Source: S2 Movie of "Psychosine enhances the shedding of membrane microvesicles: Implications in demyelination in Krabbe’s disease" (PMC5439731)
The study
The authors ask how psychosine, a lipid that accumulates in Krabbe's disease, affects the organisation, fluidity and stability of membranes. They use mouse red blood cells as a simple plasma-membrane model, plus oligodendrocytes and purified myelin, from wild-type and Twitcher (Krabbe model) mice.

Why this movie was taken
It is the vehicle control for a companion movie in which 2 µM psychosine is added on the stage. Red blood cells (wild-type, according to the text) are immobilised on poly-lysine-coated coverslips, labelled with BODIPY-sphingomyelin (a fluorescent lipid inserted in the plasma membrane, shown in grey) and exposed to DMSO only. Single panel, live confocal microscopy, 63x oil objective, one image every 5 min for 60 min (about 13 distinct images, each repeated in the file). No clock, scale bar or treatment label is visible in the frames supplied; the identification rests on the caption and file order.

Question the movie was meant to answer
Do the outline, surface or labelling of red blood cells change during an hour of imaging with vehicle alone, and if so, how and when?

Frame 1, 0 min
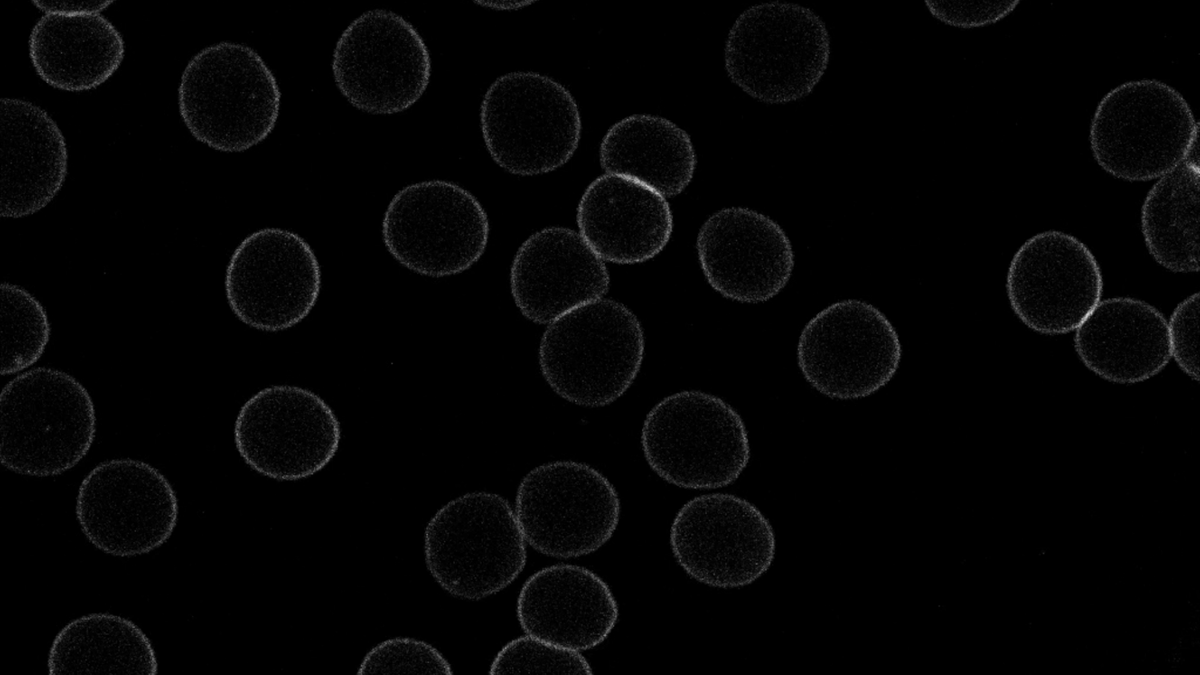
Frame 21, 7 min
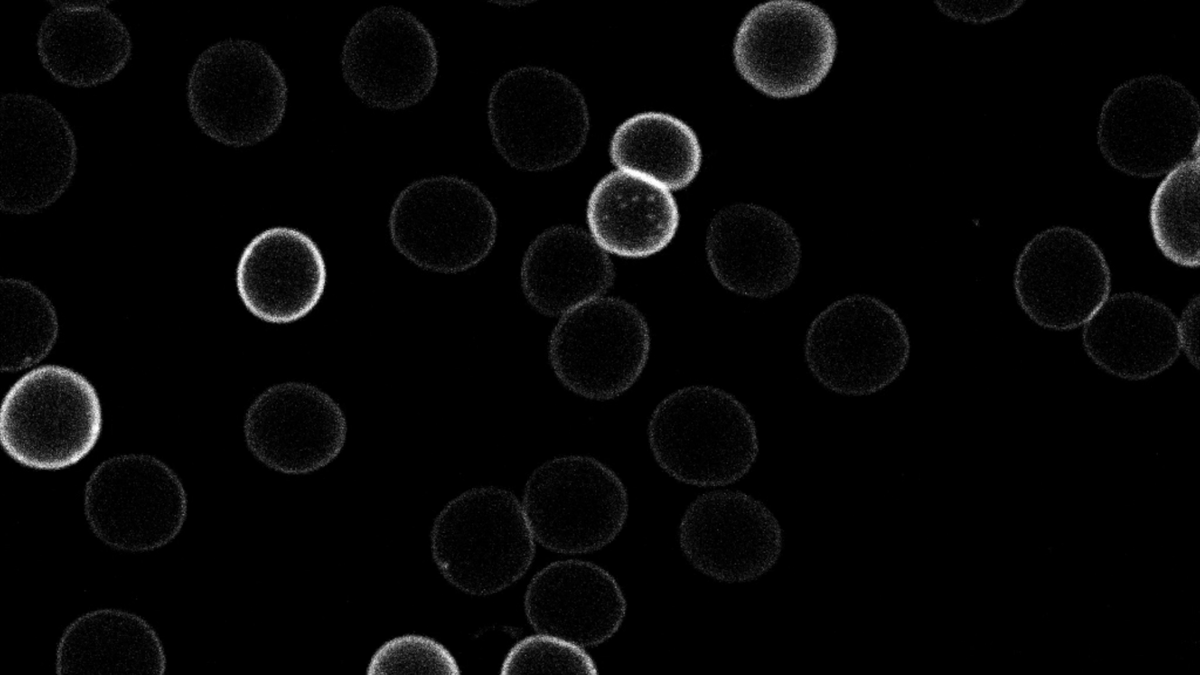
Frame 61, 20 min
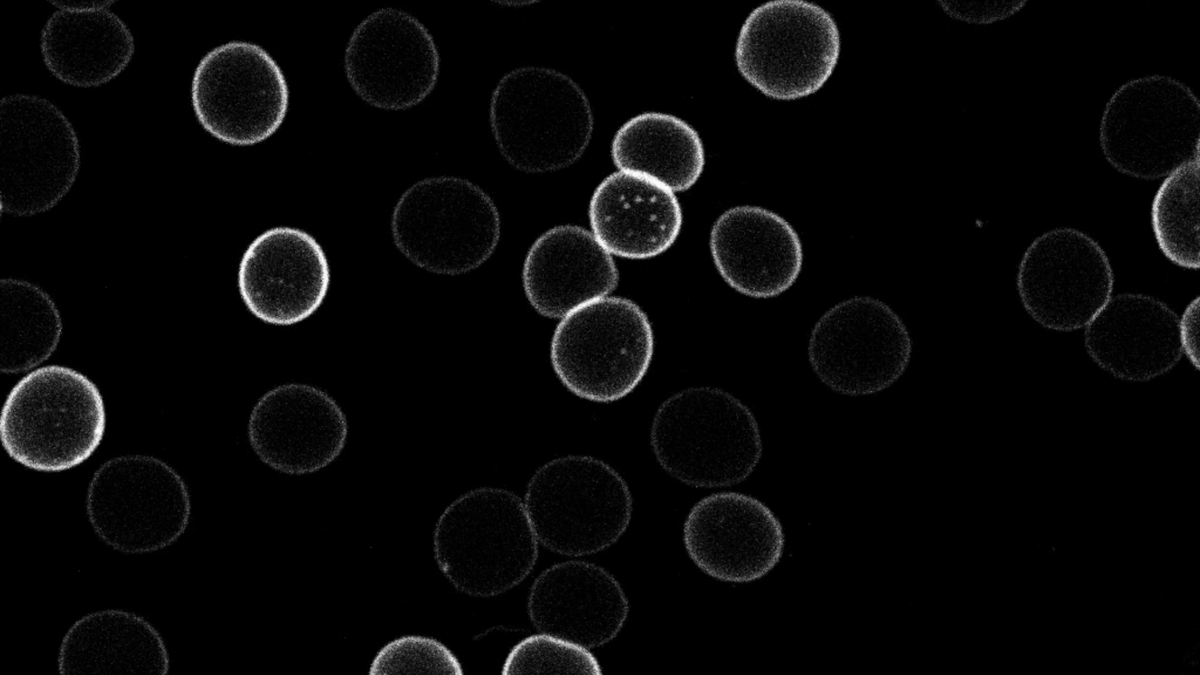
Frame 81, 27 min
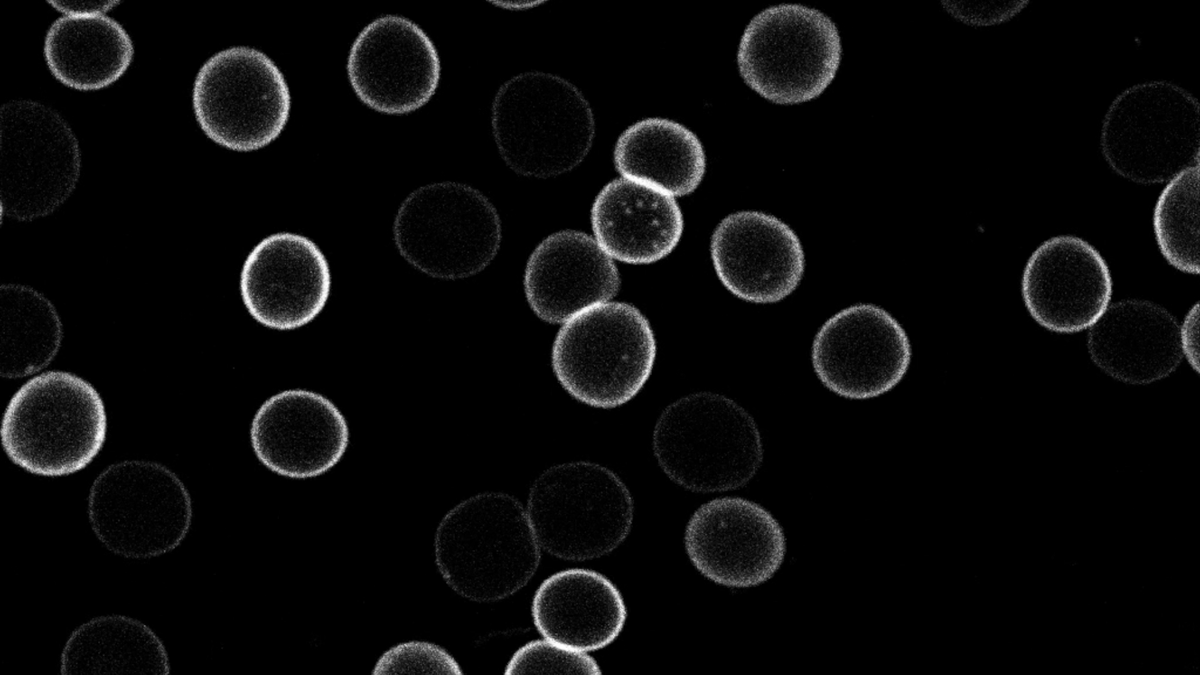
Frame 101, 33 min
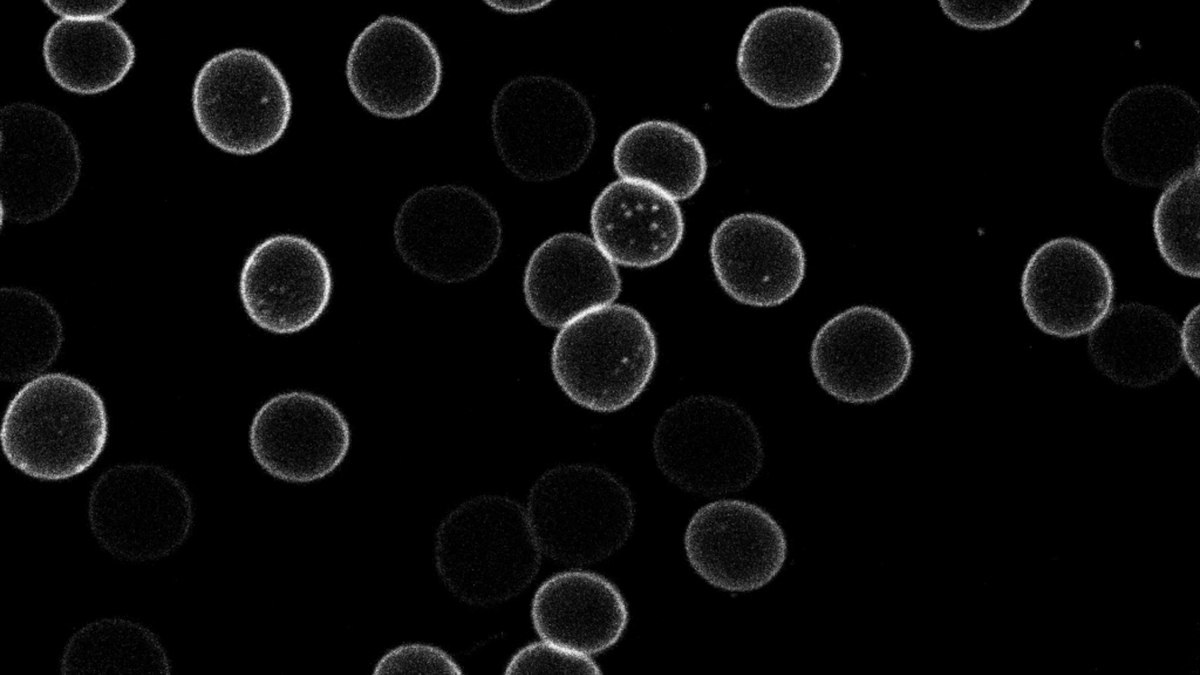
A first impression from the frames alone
Vehicle-only red cells switch one by one to a bright BODIPY-sphingomyelin state that never reverses. Seen: each membrane goes from a dim to a strong rim, usually within one image interval, while neighbours stay dim. No cell reverts, and about four remain dim at the end. A focus or gain change would affect all cells together. Inference: each cell passes its own failure threshold. Loss of haemoglobin and its quenching during light- or adhesion-induced lysis is the simplest candidate; probe entering a permeabilised cell is an alternative. Most of this control population is therefore altered by the end, so a bright rim cannot by itself be assigned to psychosine.

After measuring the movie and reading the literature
Control red cells abruptly brighten, one after another
In one vehicle-only control movie, 26 of 30 measured red cells jumped about 3.7-fold in membrane fluorescence at different times and stayed bright; loss of haemoglobin, which normally dims such dyes, is the likeliest reason, but haemoglobin was never measured.

What cannot be tested comes first: haemoglobin, dye entry, light dose and a dark or DMSO-free field are not in these files, so both mechanism and cause remain inference.

What is seen: in one vehicle field, 26 of 30 measured red cells (19 of 23 whole ones) rise abruptly in membrane fluorescence; 4 stay dim. They switch in batches: eight by the second of 10 distinct images, five by the fourth, six by the fifth and seven over the last three. Median rise is 3.7-fold at the rim and 2.8-fold over the face. Signal summed over a fixed disc rises at least 2.4-fold in 10 of 10 isolated switchers and stays flat in two isolated dim cells. None of the 26 reverts, although two switch only in the last image. Most steps span one interval, but cell 29 needs two, and cells 5, 6 and 14 keep rising in summed signal.

Common drift, an early dimming and a focus sag over images 6-8 are present, but affect all cells together. Saturation is negligible. Position, starting brightness, size and contact do not predict timing, with limited power.

The likeliest explanation, about 65%, is loss of haemoglobin. Haemoglobin quenches green fluorophores strongly inside red cells, as shown with calcein, so an emptied cell that keeps its membrane should brighten. Probe reaching the inner leaflet should give at most two-fold without new dye (inference). Against this reading, rim radius falls 3.7% relative to unswitched cells (14 of 18), so a change of shape in the optical slice could contribute, and the paper's bulk haemolysis is only about 5-7%, under different conditions.

Repetition is weak: one edge-cut cell in the psychosine movie steps up, by a smaller factor. Most other cells there are bright, and some already budded, at the start; the last five images are repeats.

All six budding cells in the control had switched early (6 of 19 versus 0 of 11, p=0.061), but 13 early switchers did not bud and time is a confounder.

The paper passages searched mention only 'minimal protrusion'. Figures 2-6 and S1 Fig do not plot the switch. Nearest known work is PMC2582953; what is left is this membrane-probe case. It is a useful caution about this control field, not evidence that psychosine's effects are false.

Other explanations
1. Change in cell height or shape bringing more membrane into the optical slice: about 17%. For: radius falls 3.7% (14 of 18); z is not recorded. Against: face and summed in-plane signal rise as well as the rim (10 of 10 isolated switchers, at least 2.4-fold), with outlines almost unchanged. Not excluded, since single-slice data cannot give whole-cell signal.
2. Probe reaching the inner leaflet or internal sites of a permeabilised cell: about 8%. Against: washed cells, and at most 2-fold expected without new probe (inference). Background is clipped near 0, so dye in the medium cannot be assessed.
3. Relief of BODIPY self-quenching or excimer-to-monomer change with haemoglobin kept: about 7%. BODIPY-SM excimers are known; no red channel here.
4. Focus, gain, display or splicing: under 3%. Common changes exist but hit all cells together.
5. Spreading lysis or uneven beam: not supported, but low power.

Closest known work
Nearest: PMC2582953 (opened by keyword): haemoglobin FRET-quenches calcein in intact red cells. Same: physical basis. Differs: cytosolic dye, lifetime readout, no lysis steps, no membrane lipid. Left as new: the recorded stepwise, asynchronous, lasting BODIPY-SM brightening of 26 of 30 vehicle cells.
PMC3046177 and PMC5487352, opened by keyword: BODIPY-SM on attached red cells; returned passages report domains, not brightening or haemoglobin quenching of the probe.
PMC7350142 (opened by keyword): stored red cells become spherocytes, bud and grow fragile over weeks; no switch in the returned passages.
PMC10969559 (opened by keyword): heme compounds cause spherization and ghosts; calcein lost rather than signal gained.
PMC4194377, PMC6593091 (opened by keyword): nothing relevant returned.
PMC12625480, PMC11987960: abstract openings only, haemolysis detection by other readouts.

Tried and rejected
Focus, gain, saturation and repeated frames as the source of the steps; position in field, initial brightness or radius, and contact as predictors (none significant); pre-switch ramp (1.07). S1 reversal (repeated images). Light as cause and a per-cell 'threshold' cannot be tested. Constant hazard was not tested because intervals are uncertain.

